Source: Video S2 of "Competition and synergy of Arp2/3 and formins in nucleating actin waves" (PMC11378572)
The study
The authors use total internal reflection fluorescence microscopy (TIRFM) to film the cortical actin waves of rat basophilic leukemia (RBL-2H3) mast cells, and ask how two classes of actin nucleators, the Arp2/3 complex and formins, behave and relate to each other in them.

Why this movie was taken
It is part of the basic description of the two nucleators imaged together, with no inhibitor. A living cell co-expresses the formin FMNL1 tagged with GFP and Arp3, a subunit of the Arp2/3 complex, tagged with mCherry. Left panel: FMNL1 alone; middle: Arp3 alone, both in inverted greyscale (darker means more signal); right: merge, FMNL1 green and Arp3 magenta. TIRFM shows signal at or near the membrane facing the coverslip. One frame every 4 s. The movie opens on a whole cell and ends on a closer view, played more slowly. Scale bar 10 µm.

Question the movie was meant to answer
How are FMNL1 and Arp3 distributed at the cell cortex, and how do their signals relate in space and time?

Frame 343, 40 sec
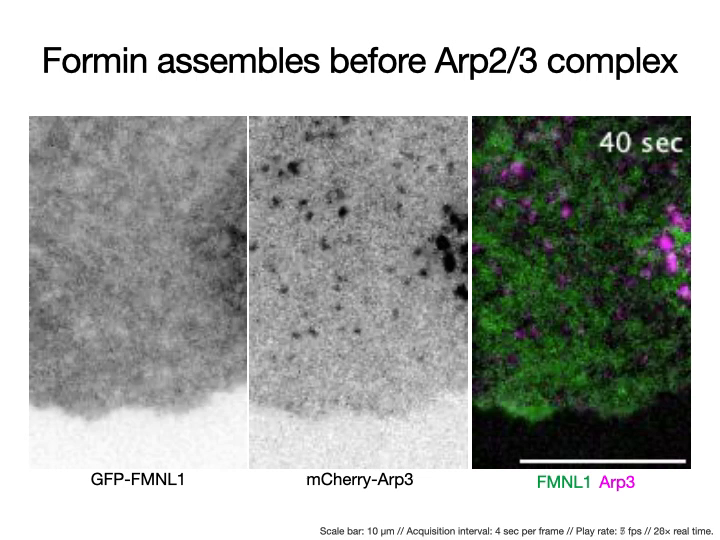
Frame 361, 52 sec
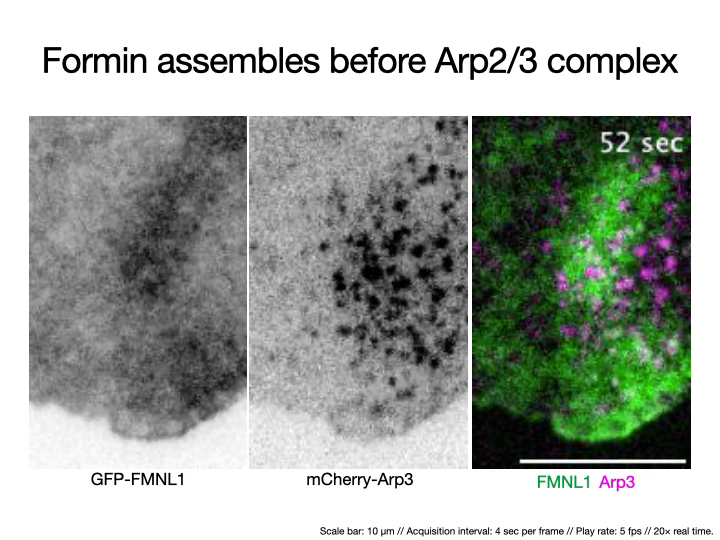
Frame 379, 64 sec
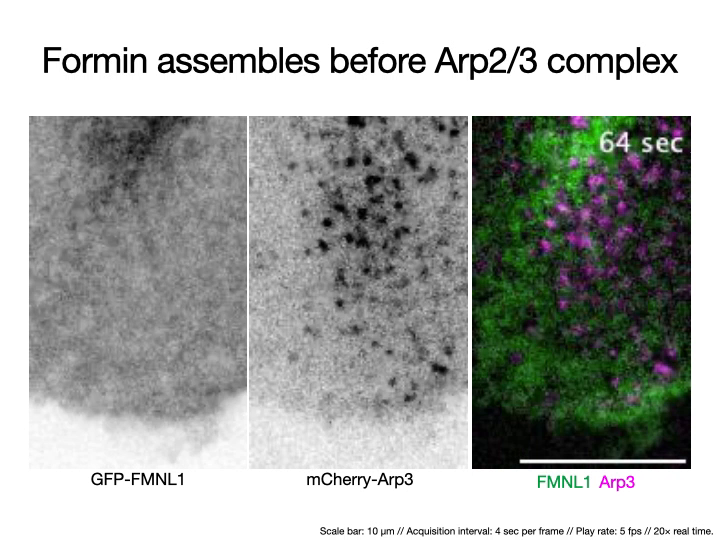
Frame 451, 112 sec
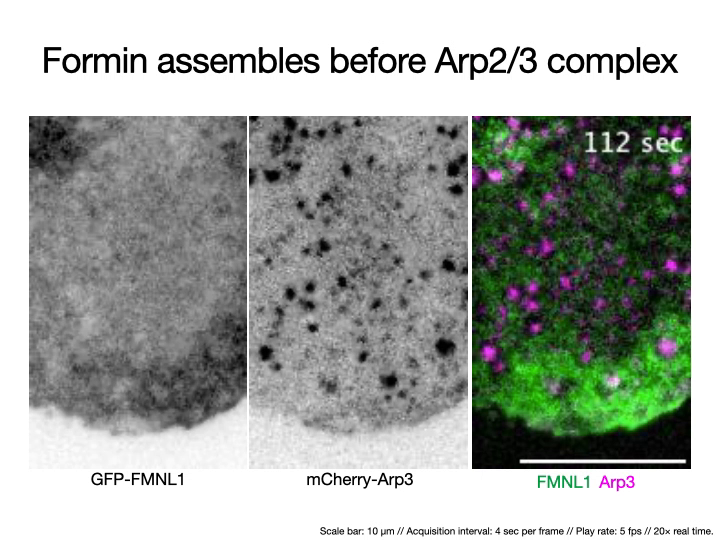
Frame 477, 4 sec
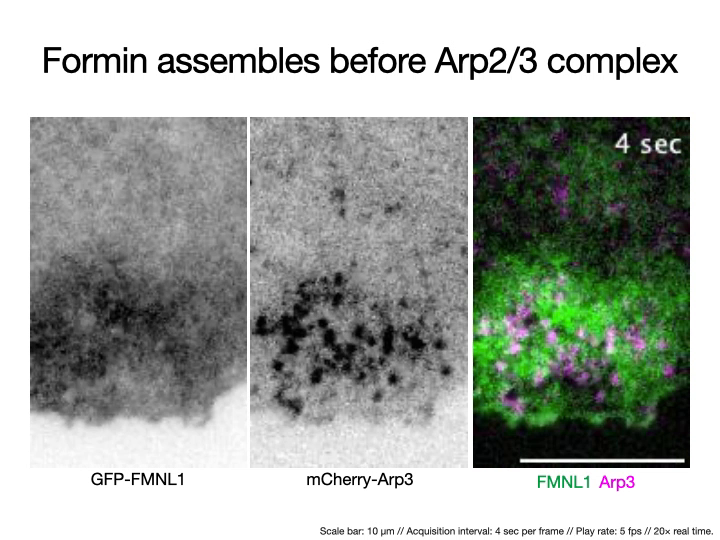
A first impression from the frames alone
Formin-to-Arp2/3 coupling may depend on whether a wave is leaving or reaching the margin. Seen: when activity starts at the margin and moves inward (0-8 s), FMNL1-rich cortex fills with dense Arp3 puncta. When FMNL1 arrives at or ends on the margin (52-64 s, 104-120 s, and the flank margin at 44-48 s), the same or similar cortex gains strong FMNL1 but few puncta, with diffuse Arp3 and a rim instead. The place is therefore not intrinsically unable to make puncta. Inference: the output of an FMNL1 pulse may depend on the direction or phase of the wave, for example because an Arp2/3 activator is used up by the end of a run, or because high tension or curvature at the edge suppresses the puncta. The notes treat this as a margin effect and do not relate it to travel direction. The number of events is small, and the flank that fills with FMNL1 at 64-68 s but gains puncta only at 72-76 s shows that timing also matters.

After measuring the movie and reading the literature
Wave direction barely alters Arp2/3 spots near edge
In two mast cells, places 1.5-3 micrometres from the cell edge gained about as many Arp2/3 spots from formin waves moving inward as from waves moving outward, and only the outermost 1.5 micrometres leaves open a weak effect of direction.

A diffuse cloud of the formin FMNL1 sweeps the ventral cortex of these mast cells, and Arp2/3 puncta follow within seconds. The first reader saw that a wave leaving the bottom margin came with dense puncta, while waves ending there brought FMNL1 but few puncta, and proposed that output depends on direction.

The images are real, but they compare different depths. The dense puncta of the inward event lie 3-12 um inside. At 1-3 um, the one inward event gave 2.97 and 3.35 puncta per 10 um2 on its two sides; two outward events on the right gave 2.30 and 3.40, a weaker one on the left 1.23, all from 2-5 puncta per frame. Of the flank cases, the left at 44-48 s was not puncta-poor (5.09 near the edge, 4.50 inside), while the right at 120 s was.

I then measured direction, distance and puncta yield for each local FMNL1 pulse in this cell and in a second, imaged before Arp2/3 inhibitor. At 1.5-3 um outward pulses did not differ from inward in 2 of 2 cells: +0.08 (CI -0.17 to 0.35) and +0.01 (CI -0.15 to 0.16) of mean yield. Planted losses of 30% in the first cell and 20% in the second were detected over 0.5-3 um.

Some results go the other way. In the outermost 1.5 um outward yield was nominally lower in the second cell (-0.28, CI -0.56 to -0.01), with the same sign but wide interval in the first (-0.45, CI -1.2 to 0.25). It was one of many uncorrected comparisons, was absent among pulses with a known previous interval (-0.04), and sits where edge filtering is least reliable. The second cell also showed more total Arp3, but not puncta, in outward pulses at 1.5-3 um (+0.17); the first did not. The last 1.5 um is therefore undecided.

Puncta yield near the edge is lower in both cells (0.66 and 0.56 of the interior). Scaled to FMNL1, the deficit remains in the second cell (0.64) but not in the first (0.94, CI 0.75 to 1.17), so a general failure of formin-to-Arp2/3 coupling at the edge is not shown.

The source paper already reports fewer Arp2/3 puncta at the edge and suggests adhesion as a cause. A mast-cell model lets waves die at a clamped edge. Any cause is untested here. What is left as new is a direction-matched null in two cells, of limited interest.

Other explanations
1) Direction or wave phase sets the output (first reader). Against: 1.5-3 um null in 2 of 2 cells. For: 0.5-1.5 um has the predicted sign in 2 of 2 cells, interval excluding zero only in S8, one of many comparisons without correction, and -0.04 (CI -0.31 to 0.22) among S8 pulses with a known previous interval; in S8 outward pulses at 1.5-3 um carry more total Arp3 (+0.17, CI 0.04 to 0.29) with equal puncta, in line with the reader's 'diffuse instead', but main shows none (-0.02, CI -0.23 to 0.21). About 15%. 2) Time since last firing. In the 0.5-3 um band the interval coefficient per 10 s is 0.02 (CI -0.08 to 0.10) in main and 0.00 (CI -0.03 to 0.04) in S8. Not supported as the driver; main has too few pulses to exclude it. 3) Imaging: edge blur, thin lamella or lift from the TIRF field. FMNL1 and diffuse Arp3 rise there, so not simple lift; filter bias in the outer 1-1.5 um cannot be excluded and may produce both the deficit and the sign seen there. 4) Delay of puncta behind FMNL1: explains the right flank at 68-72 s against 76-80 s; covered by the -3 to +12 s window.

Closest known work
PMC11378572 (source, opened): nearest; same cells, reports fewer Arp2/3 puncta at the edge and Arp3 following FMNL1; does not relate them to FMNL1 amount or direction. PMC5762918 (opened, keyword passages): mast-cell FBP17 waves; model clamps the membrane at the cell edge and the wave subsides there; no formin or direction-matched Arp2/3 yield. PMC3206032 (opened, keyword passages): slower ventral Arp2/3 waves with integrins in U2OS, defined independently of the edge; no formin test in passages read. PMC12864879 (opening of abstract only): curvature starts Cdc42-FBP17-N-WASP clustering. PMC5364437 (opening of abstract only): FMNL2/3 in lamellipodia without changed Arp2/3 pattern. Left as new: only a direction-matched null at 1.5-3 um in 2 cells.

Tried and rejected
Faulty zoom mask, discarded. First whole-cell run cut off the top of the cell and counted edge blur as puncta, redone. First S8 run had repeated timepoints (a check and S8 lines of), redone with 24 of 99 timepoints interpolated. Rectangle labels called the 0-8 s event partly outward, so zoom counts are used. My first report said the per-FMNL1 edge deficit held generally and left the 0.5-1.5 um difference untested; a check narrows the first to 1 of 2 cells and tests the second. The left-top flank at 44-48 s, listed by the first reader as puncta-poor, was not.

